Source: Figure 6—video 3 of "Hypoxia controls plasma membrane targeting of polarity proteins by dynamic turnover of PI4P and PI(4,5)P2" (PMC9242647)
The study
The authors image live Drosophila ovary follicle epithelium ex vivo, and cultured human cells, to study how low oxygen or low ATP affects the plasma membrane lipids PI4P and PIP2 and proteins that bind the membrane by charge.

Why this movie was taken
Lgl is a polarity protein with a positively charged (polybasic) motif. TTC7 is known from cultured cells to help bring the lipid kinase PI4KIIIα to the plasma membrane. The tissue is a mosaic: ttc7-RNAi cells are marked by RFP (magenta) and unmarked cells are wild type. Green is Lgl::GFP. Left panel: magenta and green merged; right panel: green only, same field. The dissected ovary sits in a gas chamber flushed with 0.5% oxygen (hypoxia), then with air (reoxygenation). Confocal imaging at 25 °C. The printed clock, read as h:min:s, runs from 00:00:00 to 00:38:40; its colour is white in the first frame and light blue in the last, but the meaning and the time of the gas switch are not stated. No scale bar is visible.

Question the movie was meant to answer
How does Lgl::GFP distribution behave as oxygen is lowered and restored, and do ttc7-RNAi cells differ from wild-type neighbours?

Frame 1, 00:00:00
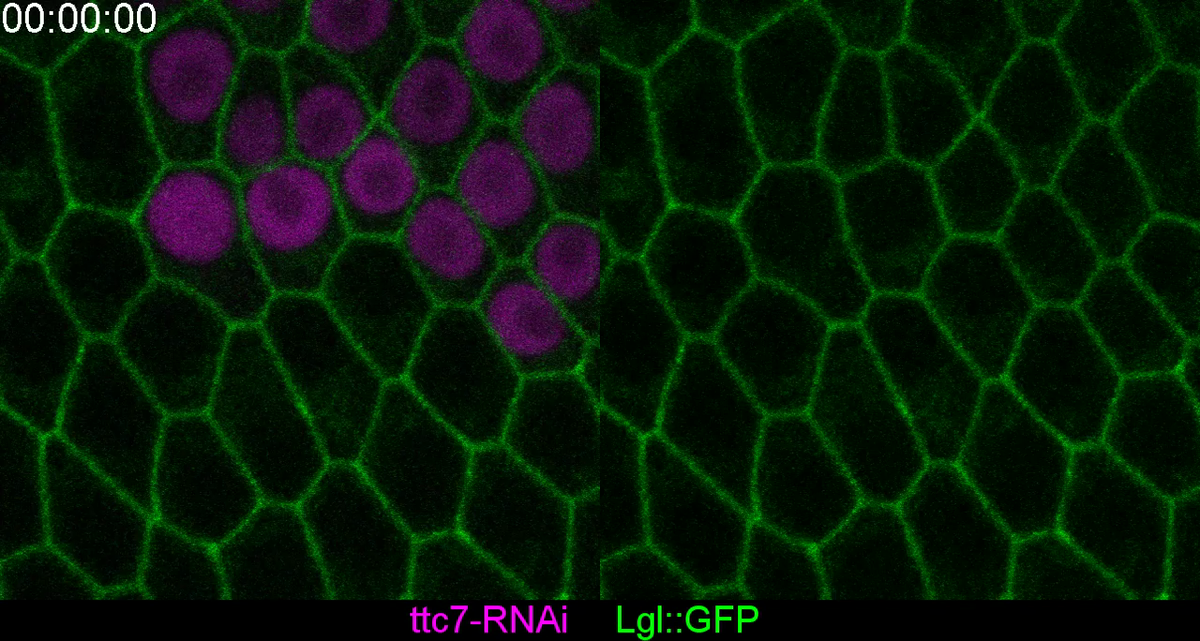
The follicle epithelium, a single layer of cells surrounding the germline, is holding Lgl at its lateral plasma membranes. Known work explains how: Lgl's polybasic motif is attracted to the negatively charged inner leaflet, where PI4P and PIP2 supply much of the charge, while aPKC phosphorylation of that motif keeps Lgl off the apical surface. These lipids turn over and must be remade with ATP: PI4KIIIα makes PI4P, some of which is then converted to PIP2. TTC7 helps bring PI4KIIIα to the membrane. Lowering oxygen should therefore test whether Lgl's attachment depends on energy supply, and the mosaic asks whether cells short of TTC7 lose Lgl sooner or recover it later.

At clock zero the attachment looks intact. Lgl::GFP forms a continuous outline around the cells, with only faint cytoplasmic signal and dark nuclei. The ttc7-RNAi cells, identified by RFP concentrated in their nuclei, have outlines broadly like those of wild-type cells, so knockdown alone has not visibly stripped Lgl from the membrane. Some TTC7 may remain, or reduced lipid synthesis may suffice while ATP is plentiful. Borders between the two genotypes combine both cells' membranes, so borders inside the clone give the cleaner comparison.

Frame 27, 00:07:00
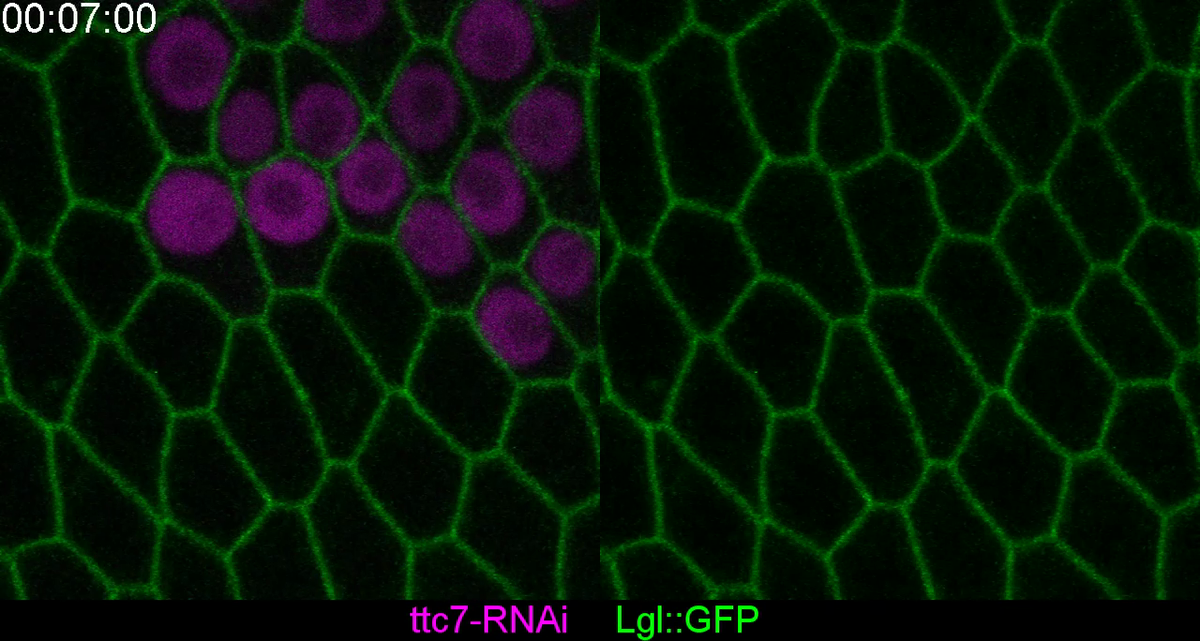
Lgl is still attached to the lateral membranes in both genotypes after seven minutes, so whatever oxygen the tissue now has, the inner leaflet evidently keeps enough negative charge to hold it. Lgl::GFP outlines stay continuous, and neither cytoplasm nor nuclei gain signal, as they should if Lgl were being released. The faint haze inside the cells instead declines gradually; this could be a slight focus shift or bleaching, so I would not read it as extra recruitment.

Borders within the ttc7-RNAi clone are perhaps a little fainter than wild-type ones, but the difference is too small to call an early loss. If hypoxia has already begun, the delay would fit the time needed for oxygen to fall in the chamber, for ATP to run down and for existing PI4P and PIP2 to be consumed without replacement. Because the gas switch is not marked, this interval cannot give a true response time.

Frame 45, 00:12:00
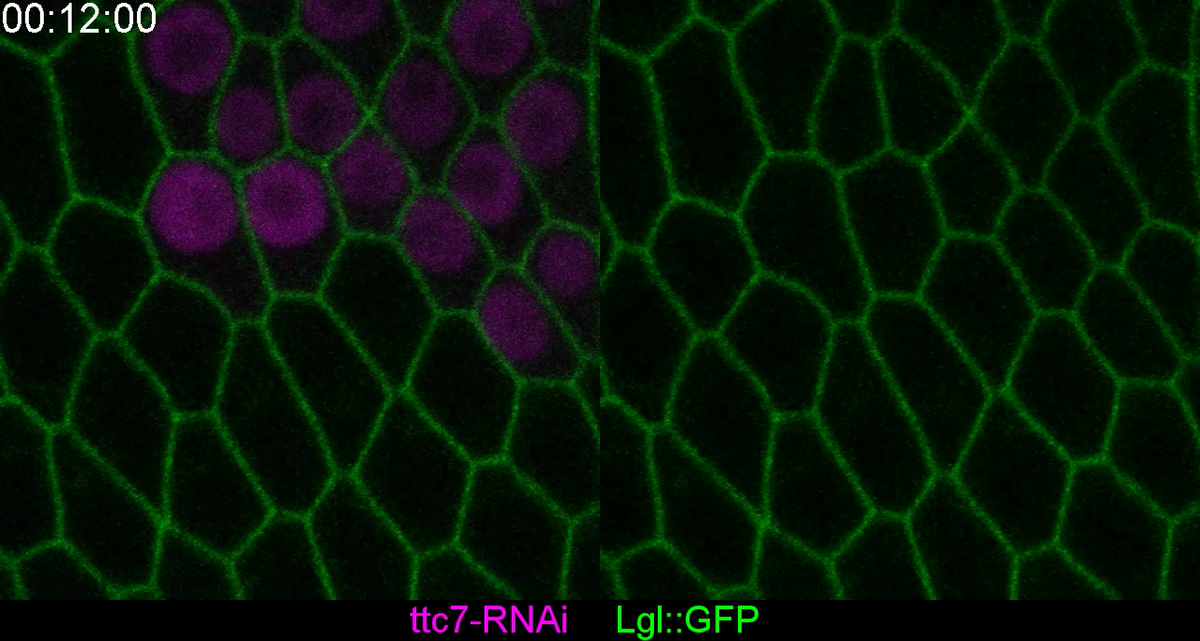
The follicle cells still hold Lgl on their lateral membranes at twelve minutes, although the first slip may have begun. Lgl::GFP outlines remain unbroken, but between seven and twelve minutes they lose roughly a tenth of their contrast in both genotypes, and the interiors brighten only marginally. That is too little to separate early release from bleaching. Borders inside the ttc7-RNAi clone stay about a sixth to a fifth weaker than wild-type ones, much as before, so the genotypes have not clearly diverged.

The RFP marker changes more. It leaves the clone's nuclei, whose signal falls by about a quarter, while the weak RFP signal in the clone's cytoplasm nearly doubles and wild-type cells gain none. Bleaching cannot brighten the cytoplasm, so part of the marker is moving out of the nucleus. If it is held there by a nuclear import signal, as its location suggests, import is probably slowing. Import depends on the cell's GTP, which is maintained by ATP, so these cells may already be short of energy while Lgl is still attached. RFP still says nothing directly about knockdown strength or membrane charge.

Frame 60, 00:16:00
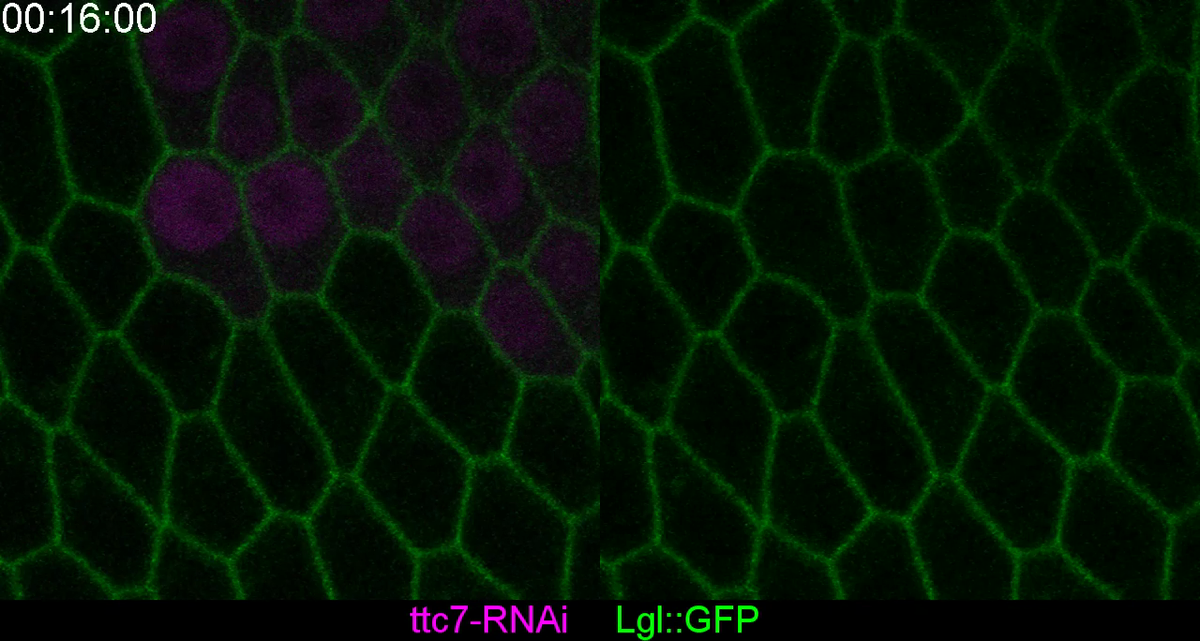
Lgl is losing its hold on the lateral membrane in both genotypes, and faster in the ttc7-RNAi cells. By minute 16, Lgl::GFP borders inside the clone keep a little under 60% of their seven-minute contrast, while wild-type borders keep nearly three quarters. The clone's outlines become faint and less crisp, most clearly in the cells farthest from the wild-type border, and its cytoplasm gains a slight haze, as release would predict. Borders shared with wild-type cells stay stronger, probably because the wild-type membrane still carries Lgl.

The likely reading is that oxygen is now limiting and ATP is falling everywhere. With less TTC7 to bring PI4KIIIα to the membrane, the clone would replace PI4P, and then PIP2, more slowly and so lose inner-leaflet charge sooner; neither lipid is visible here. Bleaching alone would not dim one genotype faster than the other, though tissue tilt could add to the uneven dimming. RFP keeps draining from the clone's nuclei while its cytoplasm fills further, which fits failing nuclear import and an energy shortage in these cells.

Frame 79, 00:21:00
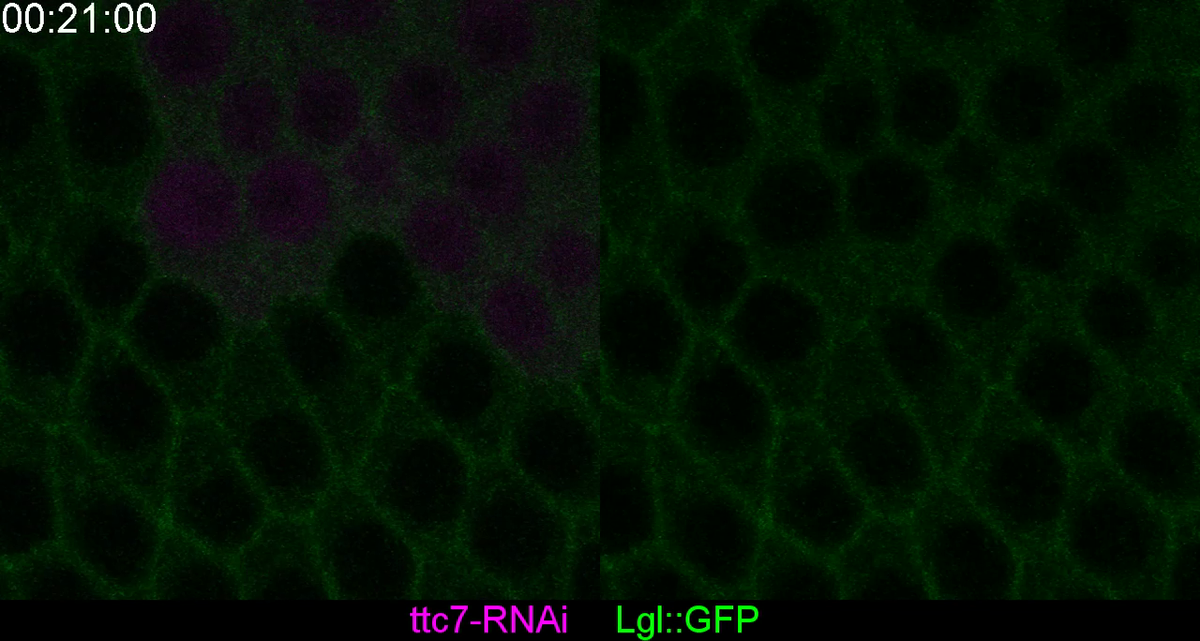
Lgl now comes off the lateral membrane throughout the epithelium, with the ttc7-RNAi cells ahead. Inside the clone, Lgl::GFP outlines are faint and broken at 18 minutes, largely gone by 19 and undetectable by 21. Wild-type outlines are still continuous at 18 but already at half their earlier contrast, then sink to faint remnants over the next two minutes. As the borders dim, the cytoplasm brightens and the nuclei stand out as dark discs: Lgl is being released into the cytosol without entering nuclei. That exchange argues against bleaching or focus loss, and strengthens the earlier reading that the clone's dimming was real release.

Clone borders reach half-loss about 1.4 minutes before wild-type ones, wherever they lie in the field, so less TTC7 makes the attachment fail earlier without being the sole cause of failure. Wild-type cells are probably running short of ATP too. Declining PI4P and PIP2 is the leading explanation, but a partial decline must suffice: in companion recordings of wild-type epithelium from this study, Lgl leaves the membrane while sensors for both lipids are still bound there. Phosphorylation by aPKC could also release Lgl, but falling ATP makes this less likely; neither was measured here.

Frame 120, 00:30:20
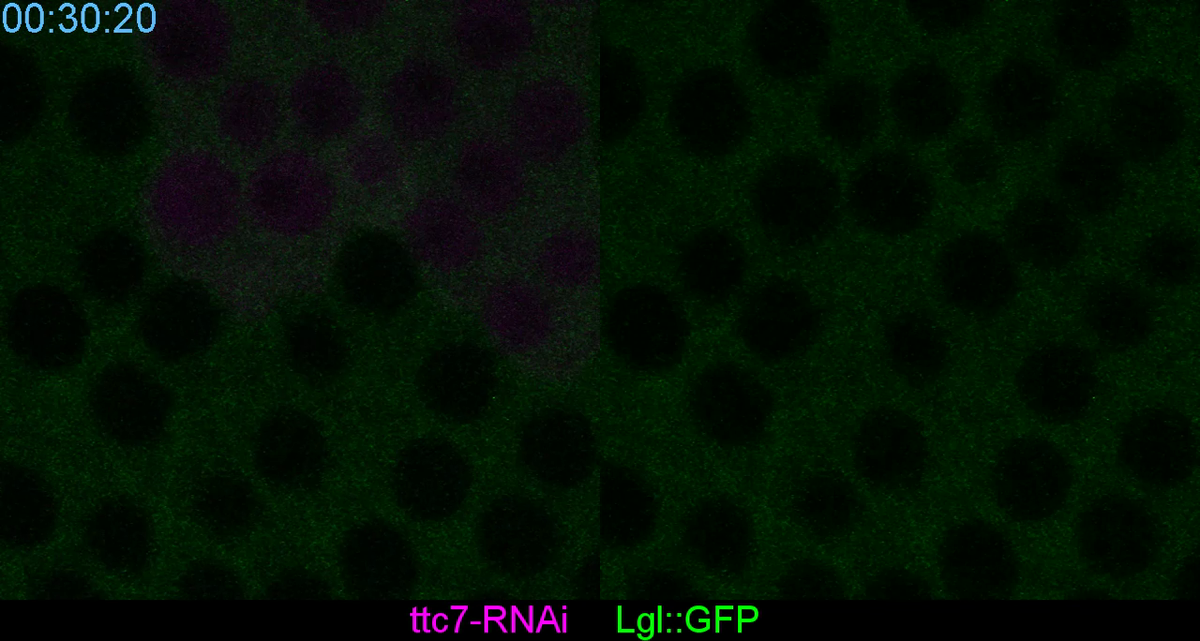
The wild-type cells now finish releasing Lgl, and the whole epithelium settles into a state with Lgl in the cytosol. Their Lgl::GFP outlines weaken at 22 minutes, survive only as scattered traces at 24 and are gone by about 26. These last traces outlive the clone's by several minutes, but part of that gap reflects stronger borders to begin with: measured at the same fractional loss, the ttc7-RNAi cells lead by about one and a half to two minutes. Both genotypes reach the same endpoint, so TTC7 affects how long attachment lasts rather than whether it fails.

From 26 minutes on, diffuse signal persists around dark nuclei, indicating that Lgl is displaced rather than largely destroyed and still does not enter nuclei. Probably ATP has stayed too low to rebuild membrane charge. The clone's RFP stays spread between nucleus and cytoplasm, which fits a lasting energy shortage.

The clock turns light blue at 30:00, just as the frame interval shortens from one minute to ten seconds, so this probably marks the return of air. No outline has reappeared by 30:20, as expected if oxygen, ATP and then lipids must recover in sequence.

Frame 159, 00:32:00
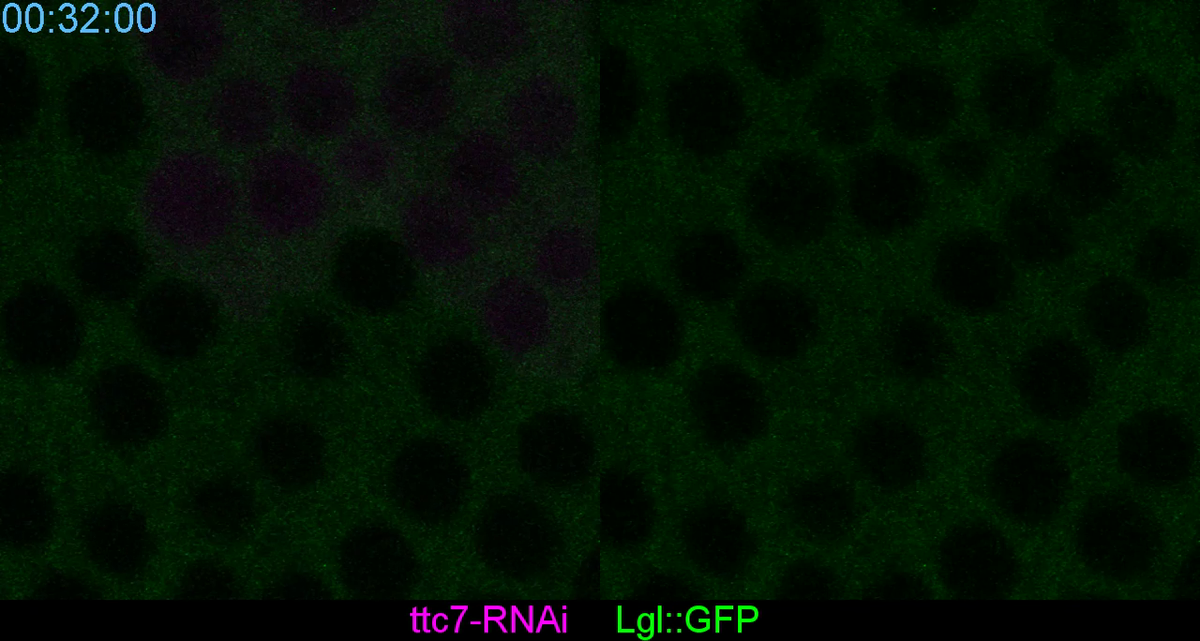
The follicle cells still keep Lgl in the cytosol, and neither genotype visibly begins to recover. Lgl::GFP stays evenly spread around dark, round nuclei, and no continuous border reappears in wild-type or ttc7-RNAi cells; the small intensity differences are no larger than the noise between frames.

If the clock's change to light blue marks the return of air, oxygen has now been flowing for about two minutes without restoring attachment. That lag is plausible: oxygen must reach the cells, mitochondria must rebuild ATP, and the kinases must then make enough PI4P and PIP2 to recharge the inner leaflet. The persistent cytosolic pool means Lgl is still available to rebind, so membrane charge, rather than Lgl supply, is probably limiting. With both genotypes still at the same endpoint, this interval cannot yet show whether reduced TTC7 slows recovery.

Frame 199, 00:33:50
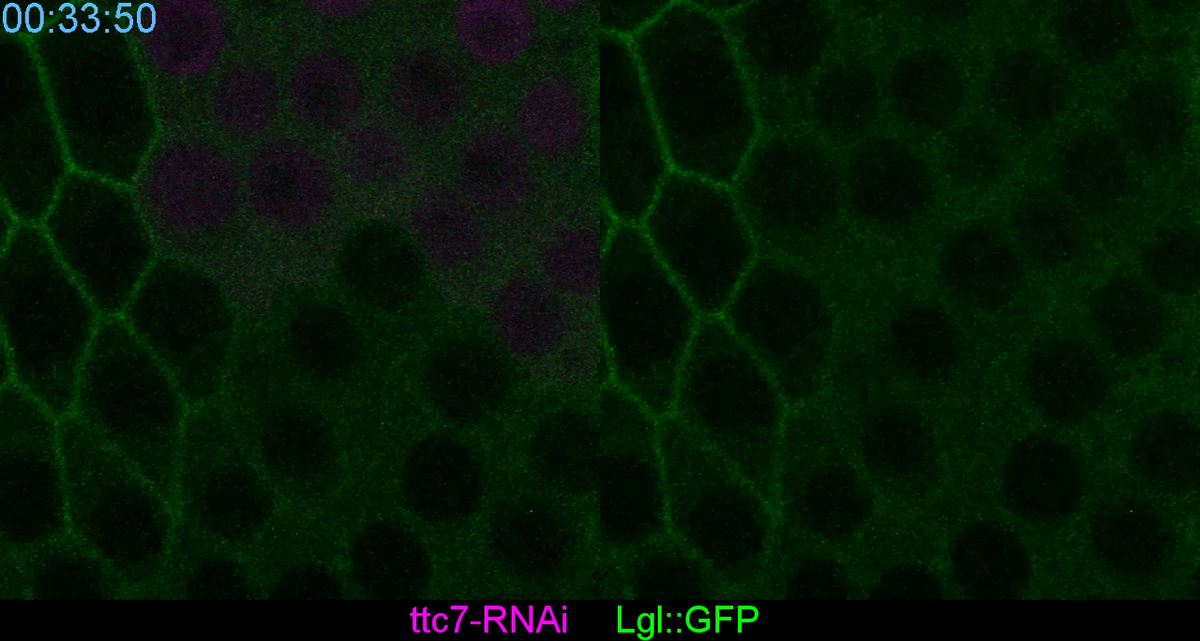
Lgl is now rebinding the plasma membrane, but only in a group of wild-type cells to one side of the clone. Faint Lgl::GFP outlines appear there at about 33:10 and become crisp, continuous borders within roughly 40 seconds, while the front of recovery advances from cell to cell. The cytosol of the earliest cells darkens as their borders brighten, so Lgl released earlier is being recaptured. That is too fast for new Lgl synthesis and supports the earlier view that membrane charge, not Lgl supply, was limiting. Returning oxygen has probably restored ATP enough to rebuild PI4P and PIP2.

The ttc7-RNAi cells still hold Lgl in the cytosol, but so do many wild-type cells farther from the recovering side, so their delay cannot yet be assigned to TTC7 loss. Lgl::GFP brightens in the clone's cytosol and nuclei before any border forms, more likely from a focus shift or recovering GFP fluorescence than from new protein. RFP also begins returning to nuclei in the clone cells farthest from wild-type tissue, which suggests that nuclear import, and so probably energy, is recovering there before Lgl rebinds. The uneven start may reflect local differences in oxygen or ATP; the outline where recovered cells meet the clone probably belongs to the wild-type membrane.

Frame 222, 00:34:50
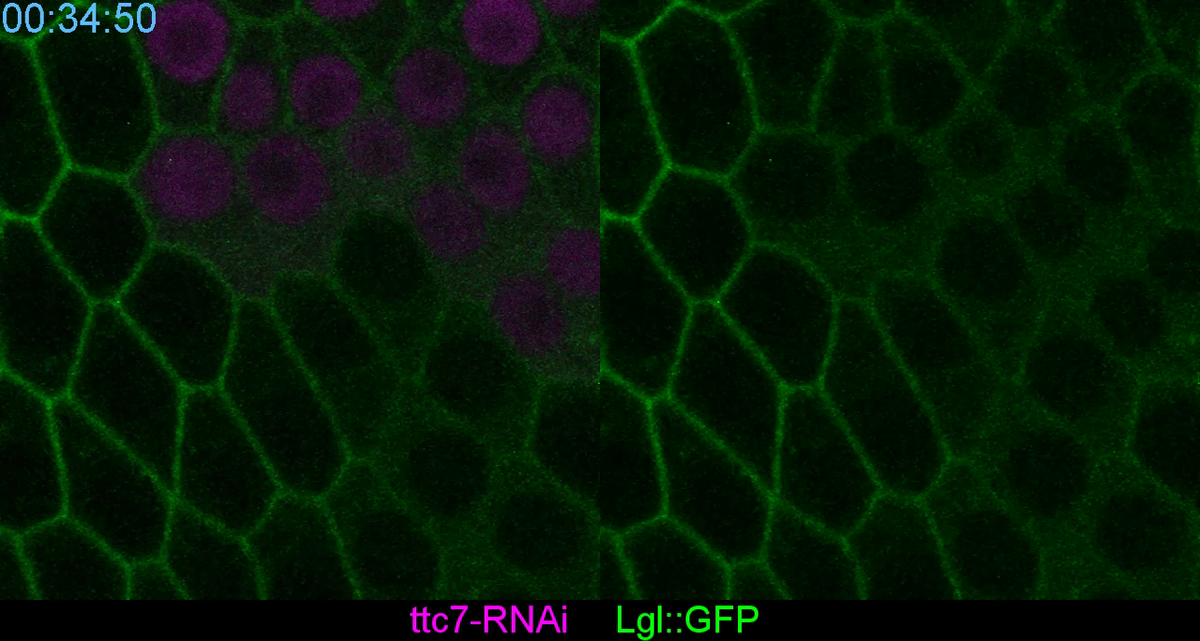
Lgl is now rebinding in ttc7-RNAi cells too, so reduced TTC7 does not block recovery. Wild-type cells still lead: over the minute, recapture advances from cell to cell, with each new Lgl::GFP border sharpening as its cytosol darkens. From roughly 34:20, faint outlines emerge inside the clone, mainly in the cells farthest from the adjoining wild-type tissue, and are distinct by 34:50. They remain weaker than the established wild-type borders, while other clone cells still hold Lgl in the cytosol.

Some wild-type cells also lag behind these clone cells, so local oxygen or ATP probably sets much of the timing. Residual TTC7 may support enough PI4P and PIP2 synthesis for rebinding; slower recharging in the clone is possible but not isolated here.

RFP refills the clone's nuclei, and cell by cell it does so ahead of Lgl: nuclei are already bright in cells whose borders are still faint. The cells that refill first are also those that begin to regain Lgl first. If nuclear import reports energy, ATP returns before the membrane can hold Lgl again, leaving a lag in which lipids could be remade.

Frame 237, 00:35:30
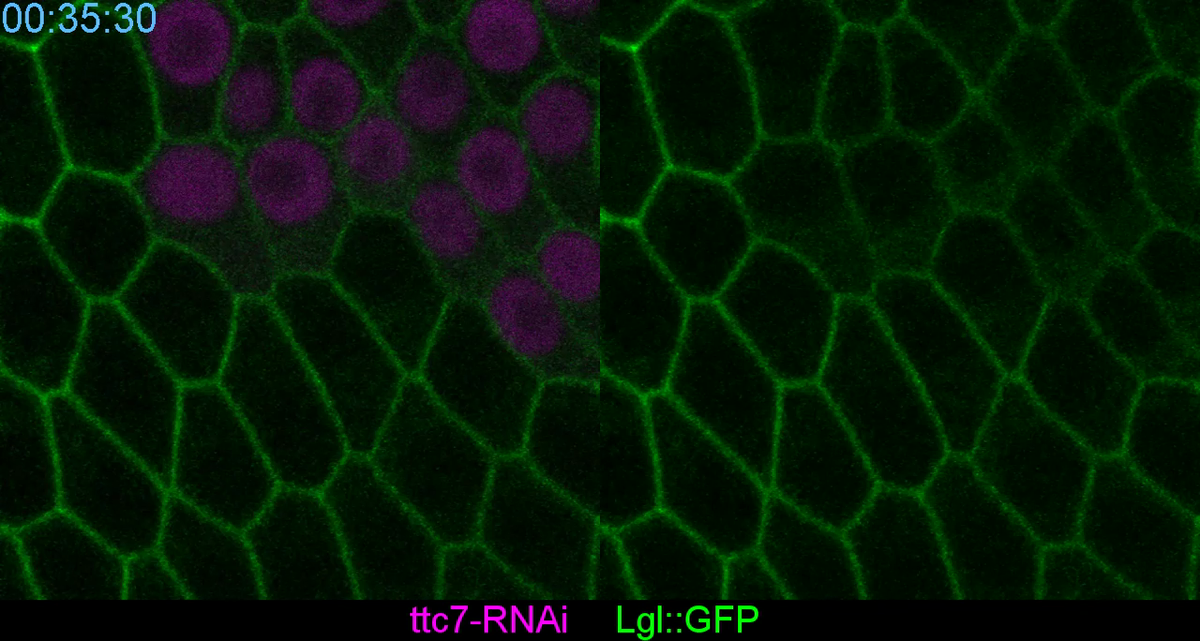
The wild-type cells now close their Lgl outlines, while the ttc7-RNAi cells lag, so a genotype difference in recovery becomes clearer. Wild-type cells that still held Lgl in the cytosol at 34:50 gain outlines from about 35:00 and have continuous borders and dark interiors by 35:30. They overtake clone cells whose faint borders had appeared earlier.

Inside the clone, Lgl::GFP borders spread to more cells but stay thin and weak, at under half the wild-type contrast, and cells along the wild-type edge retain cytosolic haze with incomplete outlines. A wild-type cell projecting into the clone clears its cytosol and forms a border while its ttc7-RNAi neighbours remain hazy. Such a sharp step between touching cells is hard to explain by oxygen supply alone, and fits a cell-autonomous need for TTC7. Local oxygen probably still shaped when recovery began, but reduced PI4KIIIα delivery probably slows PI4P and PIP2 rebuilding, and hence membrane recharging, once ATP returns.

